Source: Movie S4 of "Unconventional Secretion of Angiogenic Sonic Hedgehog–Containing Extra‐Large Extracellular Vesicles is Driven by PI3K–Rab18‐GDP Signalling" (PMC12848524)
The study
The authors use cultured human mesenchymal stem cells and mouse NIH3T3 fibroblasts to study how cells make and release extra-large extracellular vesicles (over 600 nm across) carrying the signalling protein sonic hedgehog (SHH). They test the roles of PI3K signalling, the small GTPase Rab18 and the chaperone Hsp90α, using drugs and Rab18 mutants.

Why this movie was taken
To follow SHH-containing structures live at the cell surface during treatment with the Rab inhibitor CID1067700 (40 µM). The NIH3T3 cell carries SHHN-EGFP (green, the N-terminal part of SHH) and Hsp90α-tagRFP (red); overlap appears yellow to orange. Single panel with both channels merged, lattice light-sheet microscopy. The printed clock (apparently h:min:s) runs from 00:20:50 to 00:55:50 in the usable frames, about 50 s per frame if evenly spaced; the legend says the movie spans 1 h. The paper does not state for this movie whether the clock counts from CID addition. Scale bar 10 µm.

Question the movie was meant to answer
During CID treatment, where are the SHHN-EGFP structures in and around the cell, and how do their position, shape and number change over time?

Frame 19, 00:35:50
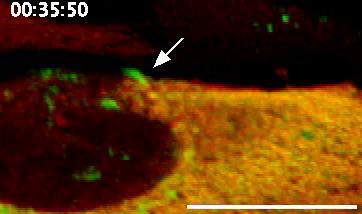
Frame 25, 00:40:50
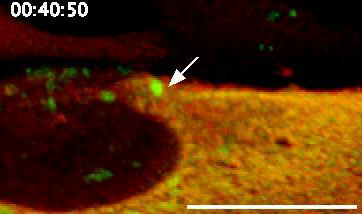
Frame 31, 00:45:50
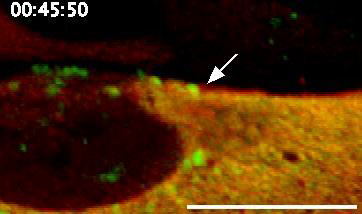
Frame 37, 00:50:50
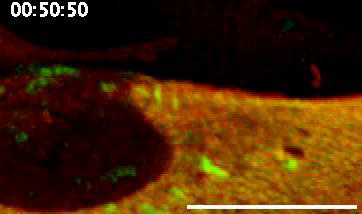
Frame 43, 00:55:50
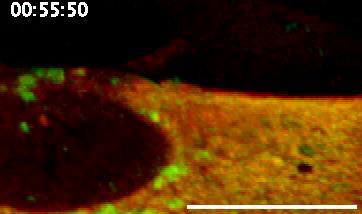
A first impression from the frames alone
SHHN body leaves the edge, and one frame later a head-and-tail SHHN rod lies inside the cell outline. Seen: a compact SHHN body sits at the edge at 00:46:40. At 00:47:30 it is absent and a rod about 2 µm long lies over the cytoplasm, roughly 3.5 µm away. The rod has a bulbous end away from the margin and a thin tail pointing back toward the old site. It is gone at 00:48:20, when a small SHHN streak is again at the old edge site. Inference: the polarity fits a vesicle drawing a membrane tubule or tether inward, with part of the membrane left behind. That would be retrieval of surface SHHN under CID, the opposite of simple release. A released body sliding over the upper surface, motion smear during the scan, or an unrelated carrier would look similar. The authors' arrow assumes continuity.

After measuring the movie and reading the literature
One-frame SHH rod: cause cannot be told
In one cell and one frame, a bright hedgehog-labelled rod appears inside the cell outline just as a nearby edge spot vanishes, but the spot is back in the next frame and no connecting strand is seen, so the movie cannot tell inward retrieval from two separate objects or from release.

What cannot be tested comes first: there is no z-stack, fast series, surface label or repeat. This is one event in one cell.

The first reader saw the frames correctly. At 00:46:40 a compact SHHN body sits at the margin beside the nucleus. At 00:47:30 that site is at background and a 2.3 µm rod, with a bright head and a thin tail, lies 3.7 µm away within the cell outline. At 00:48:20 the rod is gone and signal is back at the edge. Drift and repeated frames do not explain it.

Does the rod come from the edge body? Two facts say yes. It is the only one-frame object among 18 bright interior detections, and it appears in exactly the frame in which the edge body is missing. Its tail points within 8 degrees of the vacated site. A shared tilt of structures in this part of the cell could explain the direction, but only 8 of 16 other elongated detections lie in a broad matching range and 3 of 16 near the rod's own axis.

Three facts say no. The edge is at baseline in the very frame when a tether or remnant should show, and its signal then returns for three frames to nearly the same place. No strand joins tail and edge: frame 33 ranks below 7 of 42 other frames, and an artificial strand much dimmer than the tail would have been detected in most frames. A faint or out-of-plane strand remains possible. And the authors' arrow, which implies continuity, had already stepped about 1.6 µm between frames 30 and 31, where a simple tracker follows another body.

Depth would separate an intracellular rod from a released vesicle above the cell. The dark nucleus bordered by cytoplasm suggests an optical section and so an intracellular rod, but this is an inference, the authors label the view as surface, and the red channel is uninformative.

Two separate objects remain my leading account at about 45%, with retrieval about 25%, release about 18% and scan distortion about 12%. These are judgements, not measurements.

The paper prints this rod in Fig. 3C as a released XLEV, with a clock label one frame later than the movie, and no figure opened tests its position in depth. Shh re-entry from the cell surface is known from epithelial biotinylation, so retrieval would be a new instance, not a new principle. The useful point is narrow: this arrowed frame alone shows neither release nor retrieval. The original z-stacks of three time points would decide.

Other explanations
A. Retrieval of the marginal body inward with a trailing tubule: about 25%. For: coincident timing (unique bright event), polarity, signal left at the edge afterwards; 3.7 µm in 50 s or less is an ordinary motor speed (established knowledge). Against: edge at baseline and no strand in frame 33; edge signal returns; rod sum 27k exceeds the body's 20k (weak: saturated, contrast-stretched pixels). Untested: surface origin, motor, membrane.
B. Release, or a released vesicle over the upper surface (the authors' reading): about 18%. For: the paper labels the view as surface and says vesicles disengage rapidly; timing. Against: section-like image, rod within the cell outline. Depth untested.
C. Motion smear or scan distortion of one moving body: about 12%. For: one-frame rod. Against: the perinuclear body is rod-shaped in several of frames 35-39 without such displacement. Scan direction and volume time are not given.
The authors' arrow does not prove continuity: between frames 30 and 31 it steps about 1.6 µm from (167,86) to (193,89), and a nearest-neighbour tracker with a 0.7 µm search instead follows a different body to (157,81).

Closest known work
PMC12848524 (source, opened): same rod, read as release.
PMC9768590 (opened, passages; nearest for retrieval): in MDCK cells about 25% of basolaterally biotinylated Shh became MesNa-protected after 120 min, and Shh lies in tubular and vesicular subapical endosomes. Same: surface Shh re-enters expressing cells. Differs: epithelium, biochemistry, no CID, no single micrometre-scale body.
PMC12858347 (opened, passages): ShhN leaves the TGN in clathrin-dependent puncta in HeLa; outward carriers exist, but not 2 µm rods.
PMC4021352 (opened, passages): motor-driven vesicular-tubular ER-to-Golgi carriers; general precedent only.
PMC6178983 and PMC12712889: search results only, not opened.
Left as new if true: retrieval of a micrometre-sized SHHN body under CID; not demonstrated here.

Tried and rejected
Drift and repeated frames: none at frames 32-34. Claim that such one-frame events are common: rejected at the rod's brightness, 1 of 18. Claim that the tilt is simply the local grain (11-33 degrees in red): weakened, 8 of 16 share the broad range, 3 of 16 lie near the rod axis. Tether search: none, with measured sensitivity by injection. Red-exclusion depth test: uninformative. Intensity conservation: weak, display-scaled pixels. Nuclear-bottom measure in a check hit its search limit and was discarded. Phase-correlation drift near zero may be pulled by compression blocks, so margin positions were used.

